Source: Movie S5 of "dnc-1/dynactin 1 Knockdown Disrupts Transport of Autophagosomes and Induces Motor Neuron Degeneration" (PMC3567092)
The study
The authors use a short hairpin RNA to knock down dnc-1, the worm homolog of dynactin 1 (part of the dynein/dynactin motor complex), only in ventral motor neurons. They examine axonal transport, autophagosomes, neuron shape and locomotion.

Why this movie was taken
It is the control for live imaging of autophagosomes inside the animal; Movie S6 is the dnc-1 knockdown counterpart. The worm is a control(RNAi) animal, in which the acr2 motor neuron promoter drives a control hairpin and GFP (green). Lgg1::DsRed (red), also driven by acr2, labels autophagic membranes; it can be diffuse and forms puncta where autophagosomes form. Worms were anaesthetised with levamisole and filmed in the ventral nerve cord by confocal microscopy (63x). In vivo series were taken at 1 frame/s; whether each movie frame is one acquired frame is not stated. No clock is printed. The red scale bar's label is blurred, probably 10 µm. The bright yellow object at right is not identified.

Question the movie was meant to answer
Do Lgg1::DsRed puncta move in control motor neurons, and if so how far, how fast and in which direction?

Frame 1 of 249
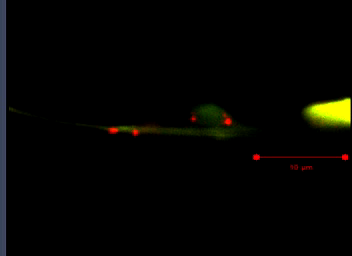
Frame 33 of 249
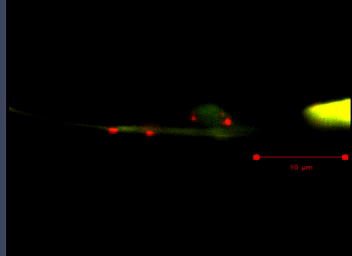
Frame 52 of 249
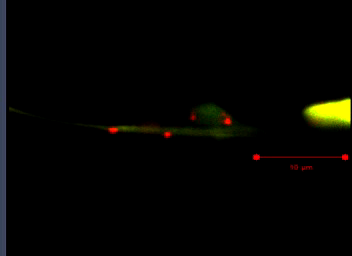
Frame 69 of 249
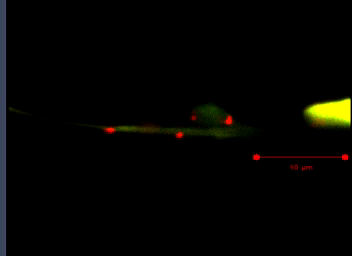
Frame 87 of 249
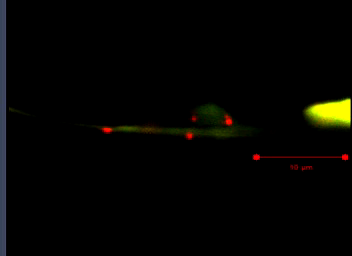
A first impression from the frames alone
The farther punctum makes one-sided excursions from a repeatable forward limit. Seen: the notes call this confined shuttling, but in the sheets the range looks asymmetric. In frames 1, 8, 33-64, 78, 98, 106 and 120-128 the punctum lies at almost the same forward position. Its excursions (about frames 15-22, 69-71, 85-92, 113, 135-149) all go away from the soma, by up to roughly 0.75 µm, and it then returns. From about frame 156 the limit itself creeps forward, partly through tissue shift, before the run after frame 219. Inference: a freely shuttling or elastically tethered cargo should stray to both sides. A forward stop suggests cargo biased forward against a barrier or dock, such as a microtubule end, a narrowing or an organelle contact, and pulled back by brief opposing motor activity. The stop lies just before the brighter GFP stretch, which may mark a change in neurite calibre or in focus.

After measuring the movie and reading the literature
Stalled autophagosome slips backward far more than forward
In one control worm motor neuron, one autophagosome-marked particle kept returning to nearly the same spot, slipping away from the cell body in eight of nine excursions and overshooting toward it once, before it ran toward the cell body; what held it there is untested.

Axonal cargo carries opposing motors, so a delayed autophagosome should jitter. The question is whether this one jitters to one side of a fixed limit. The result concerns one punctum in one movie.

First, what speaks against a strict limit. The punctum overshoots by 0.33 µm at frames 25-27, frames 1-32 show no skew (-0.06), it advances after frame 165 even after drift correction, and raw positions at the loosest threshold give 8 v 3, p = 0.23. A barrier test with labelled microtubules or membranes cannot be run here.

What remains is solid but small. Movie S5 holds about 120 distinct images in 249 frames. Up to frame 150 the punctum moves with sd 2.1 px, while landmarks move less than 1 px and correlate weakly with it. Red-only and luma tracking agree. After soma correction, 8 of 9 excursions go away from the soma, reaching 0.27-0.93 µm. Two symmetric nulls, AR(1) and sign-flipped excursions, give p = 0.008 and 0.01, both post hoc. Four dwells agree within 0.15 µm.

Repeatability is poor. Of 11 puncta in S1, S2 and S6, two were as lopsided, one of them only in one window; none is control Lgg1. The neighbour in the same movie also slips backward late, but on two excursions, and leaned forward early.

The best reading, about 45%, is a soma-biased cargo delayed by a leaky hindrance. Steps toward the soma (about 0.37 µm/s) and away (about 0.24 µm/s) are near the paper's cultured-neuron speeds, and the punctum finally runs 3.2 µm toward the soma. Motor switching without any structure (30%) and a tether (18%) remain open. A narrowing is unlikely because the process looks wider toward the soma.

The paper scores only displacements over 2 µm in vivo and describes trapping at narrow axon in knockdown culture. Figs 8, 10 and S2 do not analyse small excursions, though a Fig 8A control kymograph shows a comparable zigzag. The nearest known paper reports synaptic vesicle precursors pausing at microtubule ends in worm motor neurons with under 5% reversal. What is left as new is one repeated, mostly one-sided reverser: a modest new case of a known kind.

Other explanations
1. Motor switching with pauses and no structure at the site (about 30%). For: nine excursions, post hoc tests, early symmetry, 2 of 11 comparison puncta as skewed, zigzags in Fig 8A. Against: symmetric nulls give p = 0.008 and 0.01; repeated return to one place.
2. Elastic or organelle tether with outward pulling and recoil (about 18%). For: returns faster than departures. Against: return speeds lie in the motor range and the anchor advances late. Not separable from the best reading here.
3. Tissue, focus or compression (about 5%). Against: landmarks under 1 px sd and all channels agree. It contributes about 2 px to the late creep.
4. A narrowing as the forward stop (about 2%). Against: after the punctum has left, the GFP process is wider toward the soma, half-height width 3 px at x=105-115, 4 at 120-130, 6 at 135-145. Focus or overlapping neurites could distort this.

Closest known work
Nearest, PMC7873188 (opened): synaptic vesicle precursors in C. elegans motor neurons pause repeatedly at sites identified as microtubule ends; reversals there are under 5%. Same: neuron class, site-specific pausing, escape. Differs: cargo, many vesicles per site, rare reversals. Left as new: one Lgg1 punctum making repeated, mostly one-sided reversals at one spot.
PMC10304398 (opened): human-neuron autophagosomes pause and reverse more under LRRK2 or PPM1H mutation, read as motor tug-of-war. Differs: no position limit measured in passages read.
PMC12937800 (opened): pauses are motor-driven confined jiggling with occasional slips in the transport direction. Differs: slips are forward; no fixed limit in passages read.
PMC6823667 (opened): review; reversals may help cargo pass obstacles. No such track in passages read.
PMC4674899 (abstract only): axonal endosomes under an elastic tether stall and detach; relevant to the tether rival.
PMC3567092 (source, opened).

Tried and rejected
Rejected: tissue or local green motion as cause; bleed from the green stretch or chroma subsampling; movie frame as time unit, duplicates removed; narrowing ahead; a hard wall (overshoot).
Also dropped: the near punctum as support. Its skew of -1.32 at frames 146-222 rests on two backward excursions, one at 179-194, and its earlier dwell at 1-27 shows 2 forward, 1 backward.
Window choice matters: skew is absent to frame 32 and between -0.60 and -1.11 in longer windows. The first drift script failed and the first kymograph missed the process; both were redone.

